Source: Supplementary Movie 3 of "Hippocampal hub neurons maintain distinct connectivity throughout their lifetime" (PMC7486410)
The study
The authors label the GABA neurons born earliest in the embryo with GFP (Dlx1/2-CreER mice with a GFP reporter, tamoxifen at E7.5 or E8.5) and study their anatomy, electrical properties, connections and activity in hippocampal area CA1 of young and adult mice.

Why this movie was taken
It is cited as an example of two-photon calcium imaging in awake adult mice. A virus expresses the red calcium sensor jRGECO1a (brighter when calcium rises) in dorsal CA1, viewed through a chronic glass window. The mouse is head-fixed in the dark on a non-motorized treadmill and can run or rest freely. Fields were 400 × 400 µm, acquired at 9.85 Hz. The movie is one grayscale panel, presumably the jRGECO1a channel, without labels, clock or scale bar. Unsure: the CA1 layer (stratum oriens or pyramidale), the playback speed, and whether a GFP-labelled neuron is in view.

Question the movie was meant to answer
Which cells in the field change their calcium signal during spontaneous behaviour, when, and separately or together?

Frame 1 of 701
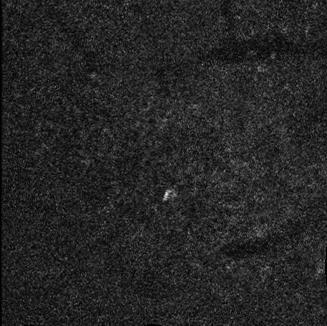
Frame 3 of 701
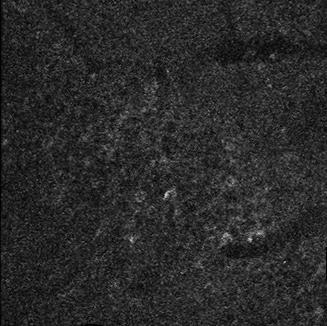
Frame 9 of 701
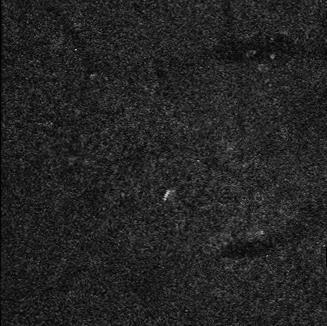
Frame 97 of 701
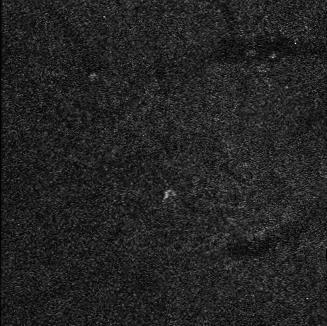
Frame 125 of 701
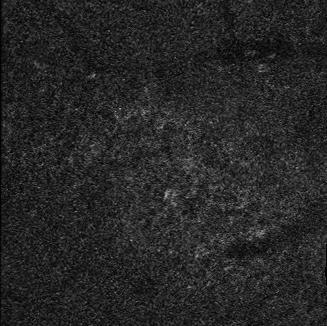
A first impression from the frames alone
The central neuron and the population volleys seem to belong to opposite brain states. Seen: the central neuron is a dim, often incomplete ring in both steady stretches (frames 1-151 and 609-701). Its clearest bouts fall mostly while the corrected image is displaced (bright at 297-341, 451-481, 501-581), although transients noted at 169 and 251 lie near the edges of that period. The notes place the layer-wide flashes (3, 7, 19, 31, 125, 139, 149, 161, 265, 615, 667) at resting alignment. Known: theta and running alternate with sharp-wave-ripple rest states in CA1, and many interneurons raise their rate with running. Inference: image displacement stands in for movement, so this may be a movement-activated GABA neuron that contributes little to rest-time volleys. It still brightens slightly in several volleys, so it is not silent in them. GFP identity is not shown.

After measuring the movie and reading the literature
One neuron active with movement, uncertain at rest
In one movie, one bright hippocampal neuron is more active during a single long stretch when the picture shakes, probably because the mouse runs, while brief layer-wide flashes come mostly when the picture is still; the neuron brightens in those flashes too, but whether that light is its own cannot be settled.

What cannot be tested comes first: there is no treadmill trace, GFP channel, field potential or second movement epoch. Everything below is one cell in one movie with one shaken epoch, and no time-aware test is significant (circular-shift p = 0.057 for the cell, 0.10 after depth matching, 0.09 for the volleys).

CA1 alternates between running, with theta, and rest, with ripples and synchronous calcium events. The first reader proposed that the bright central neuron belongs to running and the layer-wide flashes to rest.

The pattern in the pixels is there. The picture is displaced in about frames 176-603. The neuron's signal over its surround is 39 before, 67 and 89 in the two halves of that epoch, and 42 after, a larger change than in any of 190 layer cells. Its bouts look like calcium transients. Displacement probably stands for running: another head-fixed study found image motion tightly linked to locomotion.

Depth could be checked because Supplementary Movie 2 is a z-stack through this field. The neuron is a full ring at plane 18 and a crescent at plane 20; shaken frames sit about 0.2 plane shallower. So the 'incomplete ring' is partly focus and geometry. Still, in 4 of 4 shared depth bins the neuron is brighter when shaken (67-69 against 89-99).

Large volleys number 9 in 137 still frames and 2 in 214 shaken frames. The contrast holds at 2.5 grey levels (10 against 4) but not at 2.0 (12 against 9, p = 0.11). Artificial flashes added to shaken frames are found at least as well as in still ones, so shaking does not explain the lack. The two exceptions, 219 and 265, fall near zero displacement.

Whether the neuron joins the volleys is undecided. With plain surround subtraction it rises in 9 of 9 still volleys (7.2 +- 1.7 grey levels). With the surround weighted by the slope seen outside volleys (1.84), the excess is 0.2 +- 1.5 and positive in 4 of 9. Thus neither 'contributes little' nor 'is recruited' is shown, and 'opposite brain states' goes too far.

The source paper reports 9/9 early-born GABA cells activated in locomotion and 8/9 in synchronous events, and shows further cells doing both; their rate change did not differ from controls. Running-activated CA1 interneurons are common. This neuron's GFP status is unknown, and it may be a pyramidal cell. Nothing biological is left as new; the depth match with Movie 2 is the useful by-product.

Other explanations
(1) Focus shift only. For: shaken frames are slightly shallower, where the cell is fuller; rho 0.22 inside the epoch. Against: 4 of 4 depth bins, right half 22 to 38 and crescent 30 to 50 at matched depth; the shallow stretch 370-430 is dim. About 5% as sole cause.
(2) Slow change of activity or arousal that coincides with the one epoch. For: circular p 0.057 and 0.10; the 169 bout comes early. Against: return to baseline when shaking stops. About 25%.
(3) The volley response is only surround glow. For: excess vanishes at weight 1.84; frames 31 and 125 show almost none at any weight. Against: positive in 9 of 9 at weight 1 and 7 of 9 at 1.25. About 50%.
(4) Pyramidal cell, not interneuron. For: it lies in the layer and sends a bright process to deeper planes. Against: activity sustained over much of the epoch. About 40%.
(5) Volleys hidden by shaking. Tested by adding artificial flashes: detection is not lower in shaken frames. About 5% for large volleys; small or blurred ones remain possible.

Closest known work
Nearest: PMC7486410 (opened): GFP-identified cells, 9/9 locomotion-on and 8/9 SCE-on. Same: movement activation in CA1 under the same set-up. Different: pooled identified cells with treadmill data; here one unidentified cell. PMC10808551 (opened): 63.7% of CA1 PV and 56.6% of SOM interneurons positively speed-modulated; no volley comparison in the passages read; it cites Arriaga and Han 2017 (not opened). PMC6428725 (opened): CA1 oriens interneuron calcium in locomotion and immobility. PMC11844635 (opened, preprint): axo-axonic cells fire more in ripples (6.1 to 10.7 Hz). PMC5327464 (opened): image motion tracks locomotion. PMC7318612 (abstract only): z-motion correction with a reference volume. Left as new: nothing biological; only the depth check of this movie against Movie 2.

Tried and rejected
Lateral misregistration: residual at most 0.2 px. Duplicate frames: none. Bleaching: the signal returns to its first level. Whole-frame flicker as volleys: layer +4 to +10 while the vessel changes -1 to +2. Regression on depth index and layer brightness leaves +19 grey levels for the shaken epoch. My earlier statement that the cell joins volleys was narrowed after the surround-weight test. The earlier count of 12 volley frames included 667/669, which are one event.

